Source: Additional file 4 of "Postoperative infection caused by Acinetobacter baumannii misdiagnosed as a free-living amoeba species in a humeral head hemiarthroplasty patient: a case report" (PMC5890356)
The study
The authors describe a 73-year-old woman who had continuous fever after shoulder hemiarthroplasty. To look for a cause, her blood, urine and cerebrospinal fluid were sent for parasite detection and examined by microscopy as direct smears in physiological saline.

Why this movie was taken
It accompanies the description of the form and behaviour of unidentified cells in her blood. It is a single-panel view of a blood sample, with no fluorescent marker. The relief-like grey look fits differential interference contrast, which the paper used for still images of her blood, but the caption does not name the optics. No labels, clock or scale bar are visible in the supplied frames; the frame interval, magnification and day of sampling (before or after the start of treatment) are not stated. The paper does not say what each large or small body in this field is, so describe them by size, texture and outline only.

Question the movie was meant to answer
What do the cells in this blood sample look like, and do any of them change shape or position over time?

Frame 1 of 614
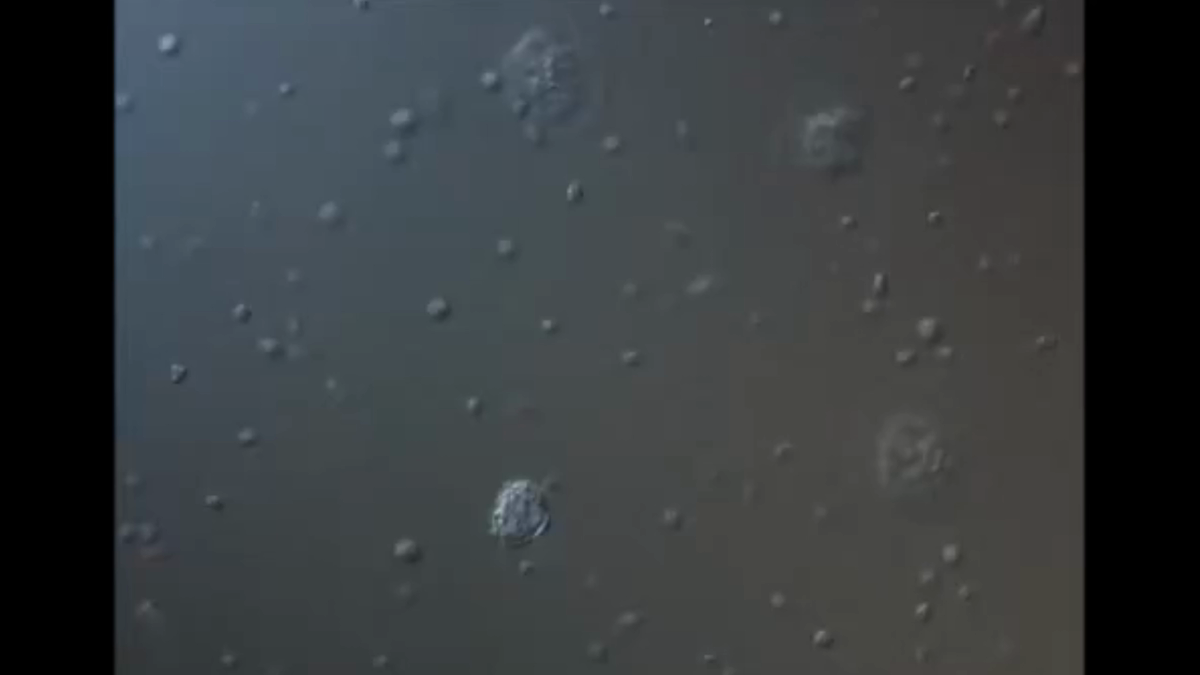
This is patient blood as a wet mount in saline, where unfixed cells can keep their membranes, granules and cytoskeleton working if they are still alive. In other work, both white blood cells and amoeboid parasites crawl by polymerising actin under the membrane, pushing out a protrusion, gripping the glass and pulling the rear forward. Shape alone therefore cannot separate host cell from parasite. The recording asks whether any body here deforms or relocates by itself, rather than drifting with the fluid or jittering by Brownian motion.

At the start, four large bodies lie among many much smaller, mostly rounded ones. One large cell is compact and strongly refractile, packed with coarse granules. Its margin is uneven, with a thin, smoother rim or fold along one side and a faint wisp at another, which could be membrane protrusions or merely attached material. The other three are broader, fainter and granular with indistinct borders; they may be flattened, degenerating or simply at another focal depth. A typical small body is only about a quarter as wide as the compact cell. Known sizes are 12–15 µm for white cells, 7–8 µm for red cells and 3–4 µm for platelets (PMC10384897), so if the compact cell is of white-cell size, most small bodies are nearer platelets or fragments than red cells. Without a scale bar this stays a guess. A single frame cannot show whether the compact cell is active.

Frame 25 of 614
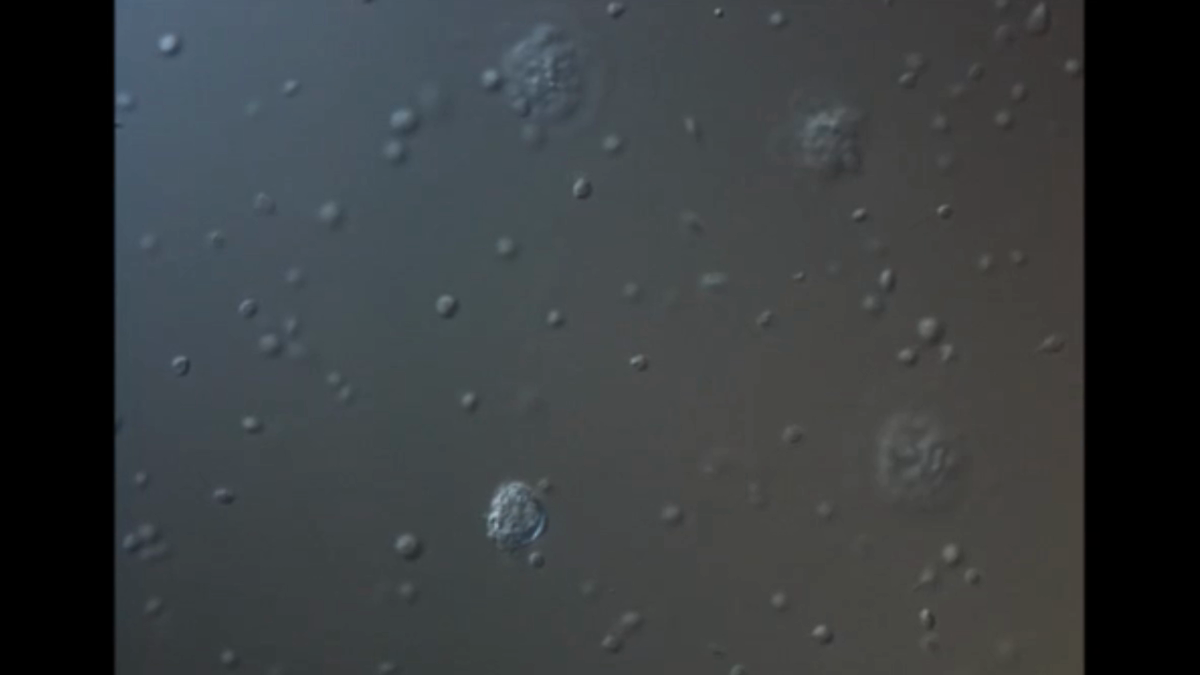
The compact cell keeps its form through the first half of this interval, then appears to change outline as another depth of it comes into view, so its surface is not yet shown to be active. Its granular body fills out along the lower margin, which had looked flattened, and the smooth rim on one side becomes a clearer crescent. Actin-driven remodelling of a thin, granule-poor cortical layer could do this, but the broad bodies and several small ones sharpen over the same frames, so a focus change is the simpler cause, with a slight roll also possible. Its displacement is too small to call crawling.

Many small bodies shift by about their own diameter or less, mostly the same way, while others nearby stay put. Weak flow probably carries the suspended ones past those settled on the glass, so this movement need not be motility. One slips closer along the underside of the compact cell. The faint wisp I noted earlier now looks more like a separate small body beside the cell than a protrusion, though a pale strand may still join them.

The three broad granular bodies hold position and show no clear deformation.

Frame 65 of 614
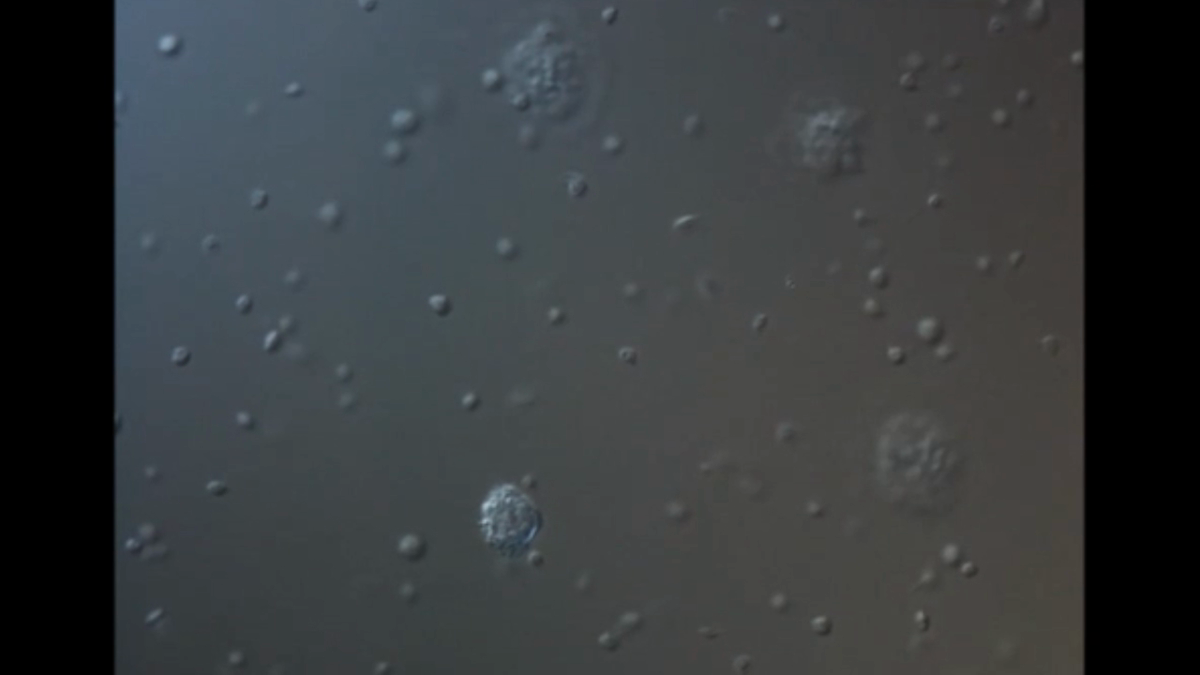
The compact cell is rounding up and shifting its granular mass by a small fraction of its diameter, away from the side with the smooth rim. That rim shrinks to a narrow crescent, while the granular area widens and bulges along the lower margin. A contracting actin cortex could draw in a thin fold and let granular cytoplasm flow into it, though a slow roll would also hide the rim. The cell creeps steadily while suspended neighbours waver back and forth before drifting its way, so flow alone explains its shift less well. This is still not proof of crawling, as no distinct pseudopod has formed.

The small body above slides along the cell's edge, which confirms it is separate. The one below barely moves and now appears to touch the cell, because the cell came to it; nothing shows capture.

Several small bodies alternate between round and oval outlines, as flattened bodies would when tumbling passively. The three broad bodies stay put, so are probably settled or attached.

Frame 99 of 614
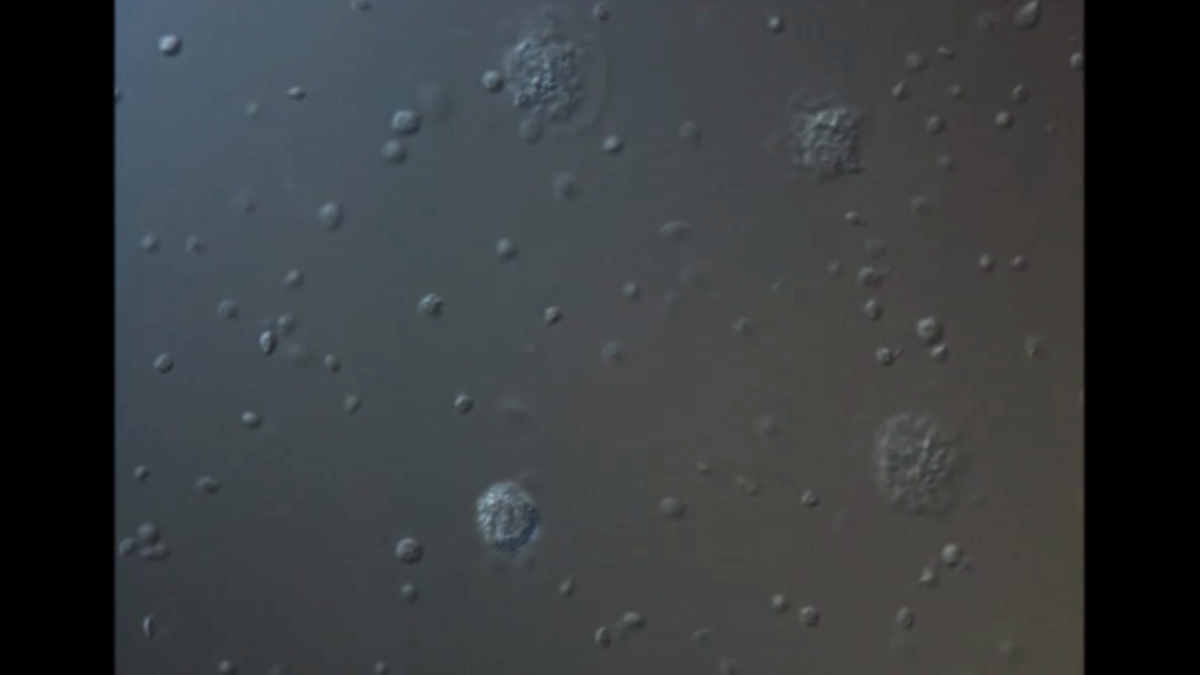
The compact cell is now being viewed at a different depth, so most of its new appearance cannot be credited to movement. Its coarse surface granules soften while an oval, granule-bordered zone emerges inside, with a smoother, shaded band along the side where the rim lay. The zone could be a nucleus, vacuole or fold, or granules being rearranged. The three broad bodies gain granule detail together, and small bodies sharpen or fade according to depth, as a focus shift predicts. This weakens my earlier idea that granular cytoplasm flowed into the rim. The cell shifts only slightly, without a clear pseudopod, and the two small bodies beside it blur away, giving no sign of uptake.

One broad body shows a pale, granule-poor margin around its granular centre, perhaps spread or swollen cytoplasm, but it stays put.

Suspended small bodies keep drifting the same way past stationary ones, so flow still suffices. One gains a lobed outline, possibly crenation from membrane or osmotic stress, or rotation.

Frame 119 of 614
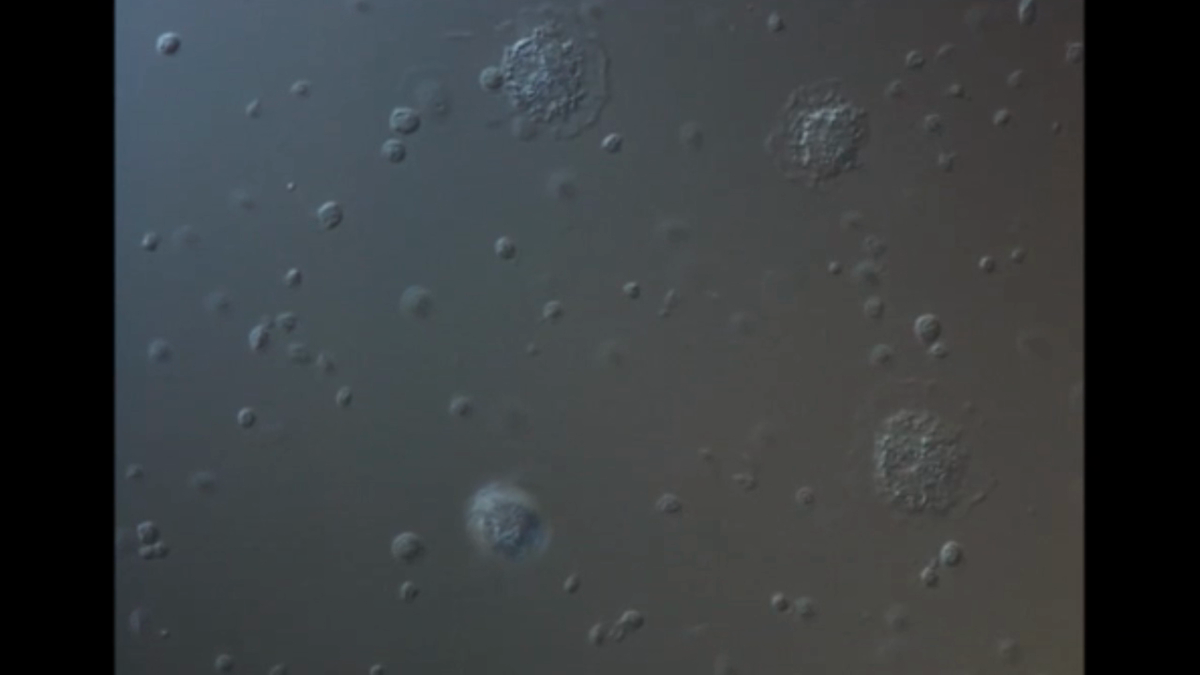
The three broad bodies now look like flattened cells or cell remains. As focus reaches their level, each resolves into a coarse granular centre surrounded by a thin, pale, ragged fringe. In other work, white cells and amoebae that spread on glass form such a granule-poor margin by pushing actin-rich cytoplasm outward, but a collapsing or leaking cell can look similar. All three fringes emerge together with the sharpening granules and none advances, so I read them as existing structure coming into view; the indistinct borders I noted at the start were largely a matter of depth.

The compact cell blurs and appears broader over the same interval, so it probably stands taller or sits at another height. Its apparent enlargement is not evidence of spreading, and its oval inner zone disappears, leaving a nucleus or vacuole unconfirmed.

The lobed small body blurs into a smooth disc, so crenation cannot be followed. Several small bodies drift slightly while settled neighbours hold still, again without showing self-propulsion.

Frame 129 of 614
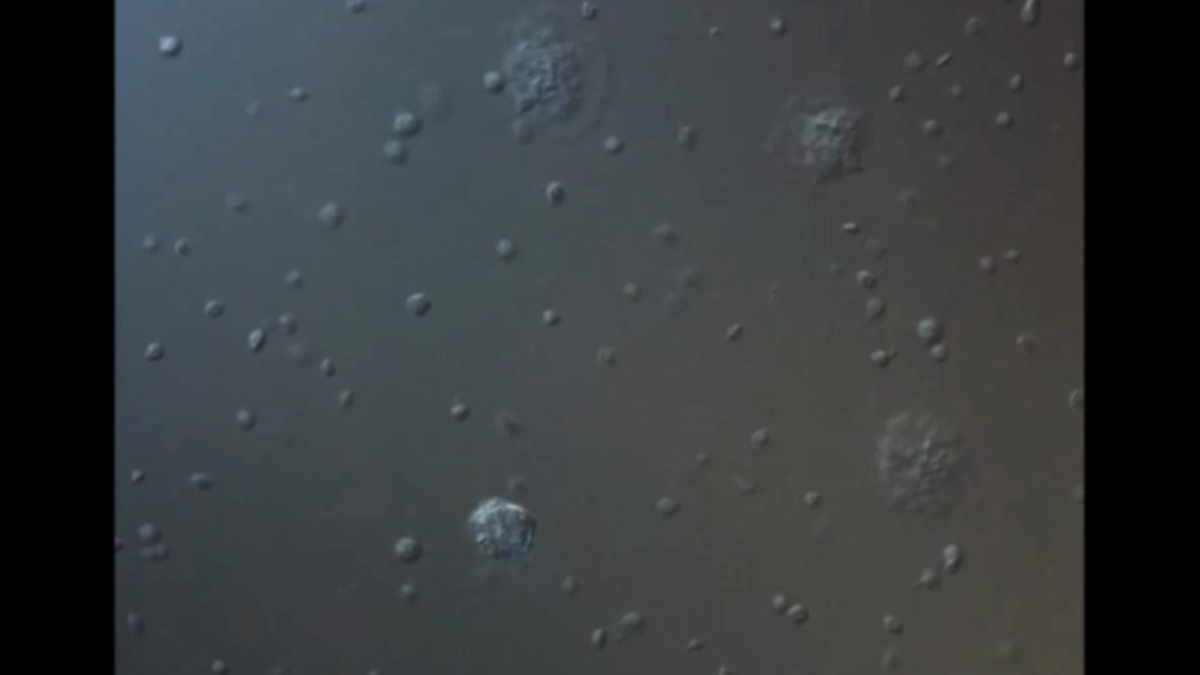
The compact cell is being viewed at its own depth again, so this interval mainly tests which earlier features were real. Its blurred halo tightens into a sharp, angular outline as the three broad bodies lose their granule detail and pale fringes. This supports two levels in the preparation: broad bodies flattened on one, the compact cell and several newly sharp small bodies on another. The cell's recent "enlargement" therefore needed no biological cause.

Refractile granules now reach almost to its edge, with no smooth crescent like the one seen earlier. Redistribution of granules into that rim, or a roll of the cell, remain possible, but a different optical section could also hide it. A faint haze beneath the cell could be thin membrane or an out-of-focus neighbour, and it does not extend as a pseudopod.

A small body reappears faintly above the cell, probably the earlier neighbour, giving no support for uptake. The cell shifts no more than some drifting small bodies do, so self-propulsion is still unshown.

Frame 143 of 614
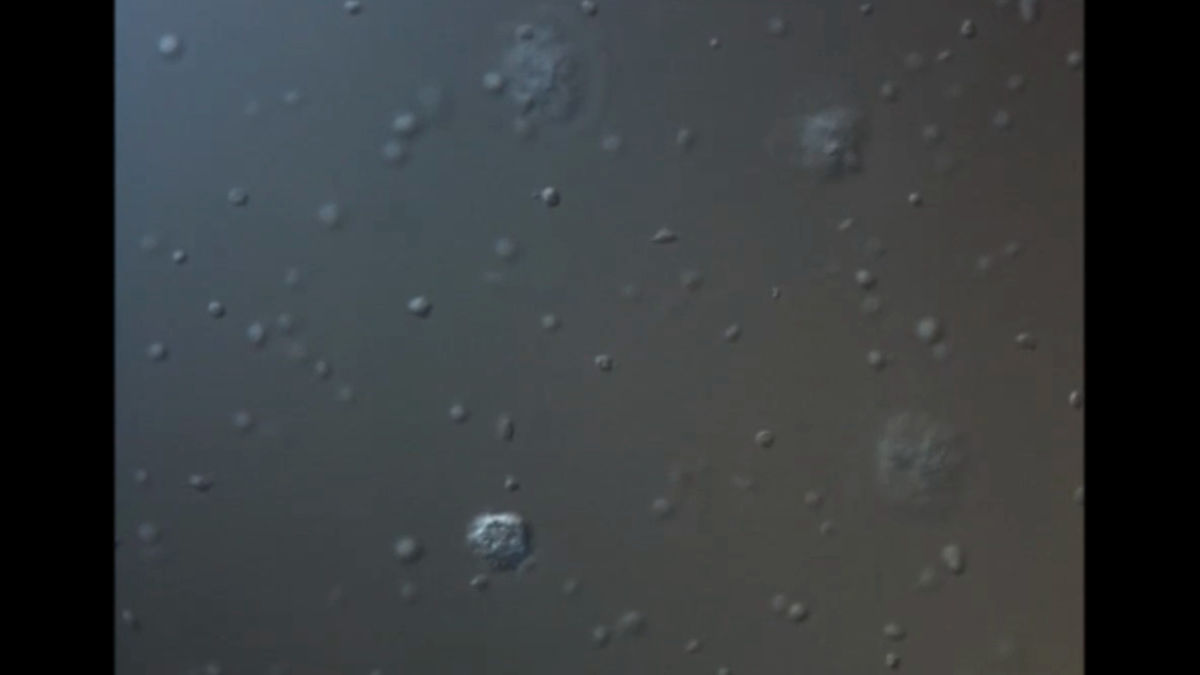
The compact cell is drawing in its upper side and shifting its granular mass toward the lower side, the direction it has crept before. Its angular crown flattens into a nearly straight edge, which drops by about a quarter of the cell's width, while its lower margin advances by rather less. Cortical actin contraction could pull one side in this way, but focus is still moving through a tall cell, so a different optical section or a slight roll could also reshape the outline. This is its quickest shift so far, much of it falling within a dozen frames, and it opens a gap below a small body that itself hardly moves; nearby suspended bodies drift far less and a settled neighbour stays put. Flow is therefore a poor explanation. Activity, rolling and the change of optical section remain, and crawling is not proven.

A small pale lobe appears at its lower corner, possibly a bleb, a short protrusion or another small body touching it; it needs following.

The haze I noted beneath the cell now looks at least partly like an out-of-focus neighbour, since a distinct small body sharpens there. The body above also sharpens, clearly outside the cell, so again nothing shows uptake. The broad bodies fade further without moving.

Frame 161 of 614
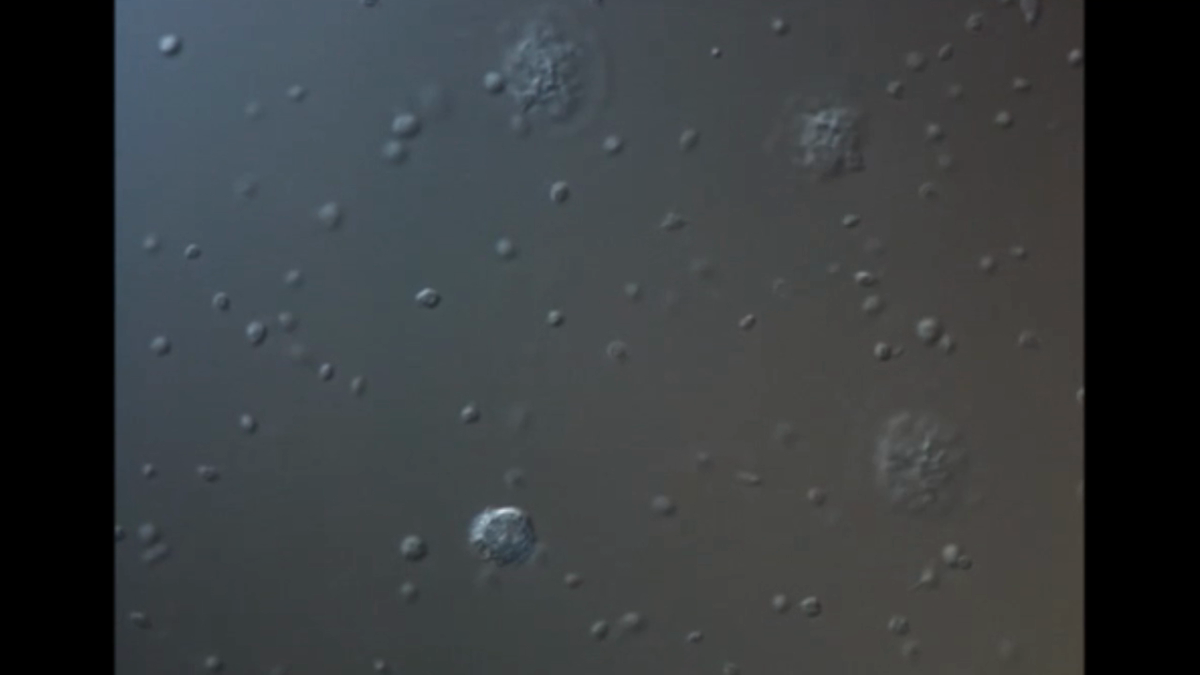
The compact cell is holding its shape after an early change of optical level. Its straight upper edge becomes a smooth dome just as the broad bodies regain granule detail and the small bodies above and below it blur, and once focus steadies the dome barely changes, so my earlier reading of a contracting upper side is weakened. The oval, granule-bordered zone and bright crescent return at this depth, suggesting a lasting internal layout or surface fold, though not identifying a nucleus. The cell shifts back a little, together with the drifting small bodies, so crawling gains no support here. Yet now that the broad bodies look about as sharp as they did before that focus excursion, the cell lies about a sixth of its width further on and is rounder. Its earlier shift was thus at least partly a real displacement or roll.

The pale lobe at its lower corner fades to haze without lengthening; a neighbouring body or static bleb remains possible.

The broad bodies' margins reappear without advancing, so spreading is not visible. One settled small body briefly looks tapered, then rounds again, probably by rocking or tilting, though brief deformation cannot be excluded.

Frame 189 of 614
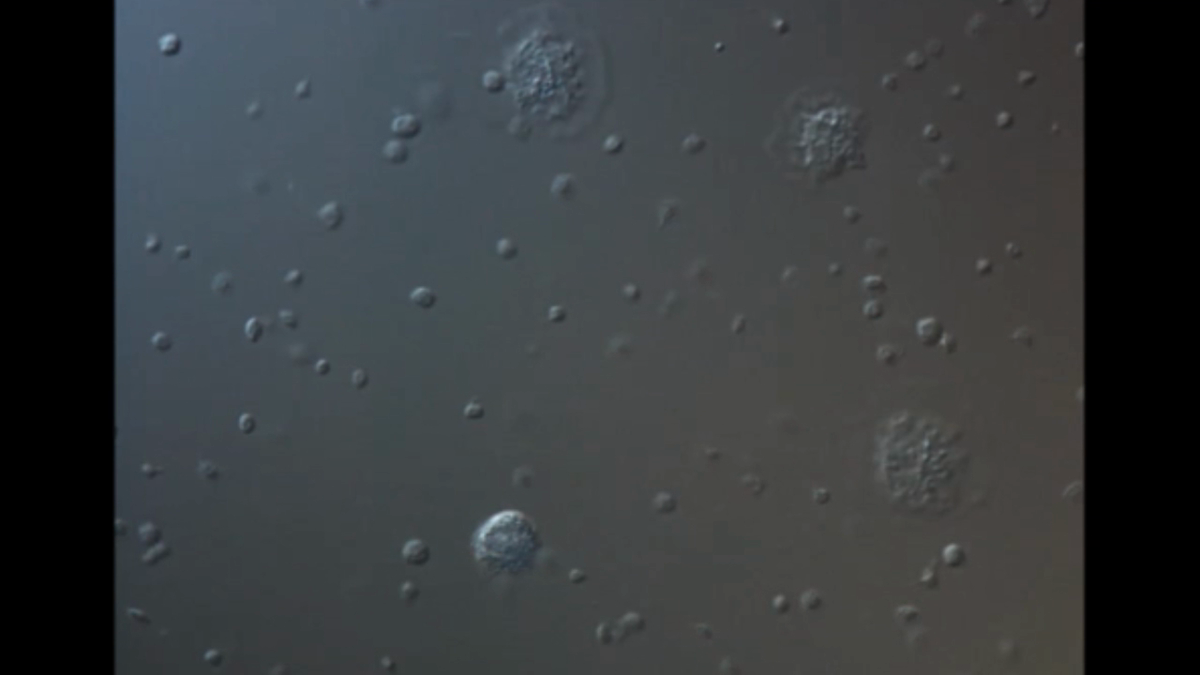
The compact cell is either widening its smooth rim or rolling to expose more of it. The thin upper crescent broadens along one shoulder, most clearly midway through the interval, while the broad bodies' focus barely changes, and the cell then settles into a rounder dome with its coarse granules confined mainly to the lower side. Actin pushing out granule-free cortical cytoplasm, as in crawling leukocytes or amoebae, could do this. However, a passive roll fits equally well, and a later focus shift, which sharpens the broad bodies, adds to the change. No pseudopod extends beyond the outline, and the cell's small displacement resembles that of the small body beside it, so crawling remains unsupported.

The faint lobe at the cell's lower corner now sits slightly apart, making an out-of-focus neighbour more likely than a bleb.

The broad bodies' pale margins clear without advancing. Small bodies change between rounded, oval and tapered profiles; one drifts and blurs, as expected for passive tilting and depth changes.

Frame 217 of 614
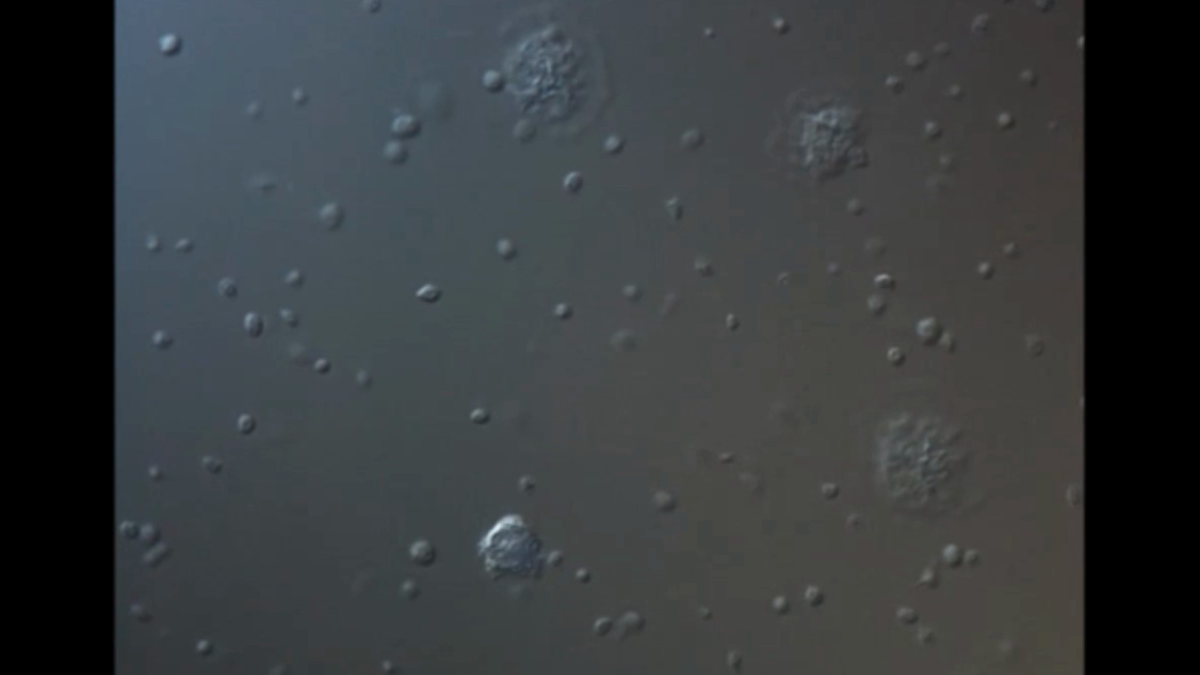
The compact cell is losing its rounded dome and becoming angular. Its smooth rim narrows into a bright cap, one shoulder slopes inward, and the lower margin becomes ragged with short, granular corners. Most of this comes late in the interval, after a slow start. Uneven contraction of an actin cortex could do it, with the lower corners as small protrusions or blebs. Focus is moving too, since small bodies above and beside the cell sharpen while the broad bodies' fringes fade slightly. A similar angular outline appeared at this level before, so part of it may be standing shape, or a roll. The bright cap was absent then, which leaves room for real remodelling.

The cell's displacement now looks passive: it shifts with several suspended neighbours by about the same distance, while settled bodies and the broad ones stay put. My earlier view that flow explained its creep poorly is therefore weakened.

The supposed lobe at its lower corner resolves into a separate small body, so it was not a bleb.

